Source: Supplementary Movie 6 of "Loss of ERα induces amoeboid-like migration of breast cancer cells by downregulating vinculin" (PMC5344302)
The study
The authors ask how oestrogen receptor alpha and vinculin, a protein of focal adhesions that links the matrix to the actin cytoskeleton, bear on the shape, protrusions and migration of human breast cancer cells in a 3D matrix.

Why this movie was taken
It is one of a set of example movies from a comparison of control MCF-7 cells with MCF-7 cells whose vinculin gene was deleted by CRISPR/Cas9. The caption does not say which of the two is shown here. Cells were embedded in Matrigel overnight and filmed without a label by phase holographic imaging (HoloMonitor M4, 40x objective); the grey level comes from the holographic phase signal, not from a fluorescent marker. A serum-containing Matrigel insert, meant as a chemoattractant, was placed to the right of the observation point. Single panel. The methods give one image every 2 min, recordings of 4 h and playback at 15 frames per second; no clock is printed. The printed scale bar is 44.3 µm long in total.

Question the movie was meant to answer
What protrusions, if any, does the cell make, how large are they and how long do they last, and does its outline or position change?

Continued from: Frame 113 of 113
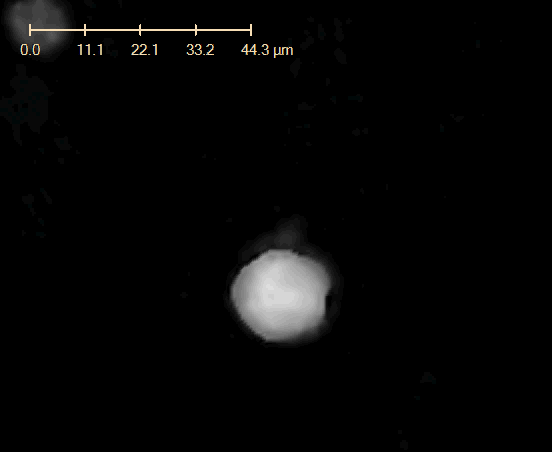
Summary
A cell in Matrigel migrates when actin pushes out protrusions, integrin adhesions grip the gel and myosin pulls the body forward; vinculin strengthens the link between adhesion and actin. This MCF-7 cell never visibly completes that cycle. For about 224 min (113 frames at 2 min) it stays rounded and about 20 µm across, without a lasting front or rear, probably because cortical tension outweighs any pull from its protrusions. One thin, low-mass peak stays at the same cortical site throughout, at right angles to the serum direction, and a low lobe of about 2 µm stays on the lower serum-facing flank. The peak creeps outward by about 1.5 µm in the first 90 min and then roughly holds. The body slowly becomes smaller in projection and steeper-sided. The cell is displaced about 11 µm, mostly in the first 20 min, but the upper-left neighbour makes a similar move to within 2 to 3 µm, so drift explains most of it. Sudden 10% swings in area (for example around frames 10 to 15 and 66 to 69) change the total phase signal too, so they are optical rather than contractile.

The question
The cell carries one main protrusion-like structure, 5 to 8 µm long including its faint tip, present from frame 1 to 113; its birth and end are not seen, so its lifetime is at least 224 min. The serum-facing lobe also lasts throughout; knobs of 1 to 2 µm on it come and go with edge sharpness. The body stays round, but its edge becomes ragged beside the peak from about frame 69, and a serum-facing notch deepens from about 0.2 µm before frame 40 to about 1 µm at the end. Both are dark gaps with signal outside them, and phase reconstruction is known to fail at steep phase gradients (PMC11723210), so they are probably partly artefact. No migration beyond drift is evident. In the study's companion bleb example (Supplementary Movie 8) the edge pattern is largely lost within 2 min (correlation about 0.5), whereas here about 0.9 remains after an hour. This cell therefore most resembles the authors' almost static "stable adhesion" class, although neither the class nor any adhesion is shown here. Whether the peak is actin, tether or gel, and the genotype, remain unresolved.

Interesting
1. The cell does not rotate. Its internal phase pattern keeps its orientation within about 5° for 224 min, and its peak and lobe keep their bearings. The gel may hold the cell, perhaps through adhesions at these sites. I am fairly sure of the observation, unsure of the cause. Beads in the gel, integrin-blocking antibody and labelled paxillin would test it.

2. The cell's projected area falls by about 9% between similarly crisp first and last frames, and its diameter across the serum direction by about 5%, while its flanks steepen. The left-hand neighbour's rim does not sharpen similarly after the first hour, which argues somewhat against a field-wide focus drift. Slow cortical contraction and rounding up could do this, with or without slight volume loss; confidence is moderate that the outline changed, low for the cause. Calibrated dry mass, a membrane dye with confocal imaging, and blebbistatin would separate these.

3. The durable peak points across the serum direction, not toward it, and gains signal and length slowly. It could be a slowly extending lamella or tether insensitive to serum, or attached gel. I am sure it persists, not what it is. LifeAct with a membrane marker, latrunculin, and serum-free inserts in both genotypes would tell.

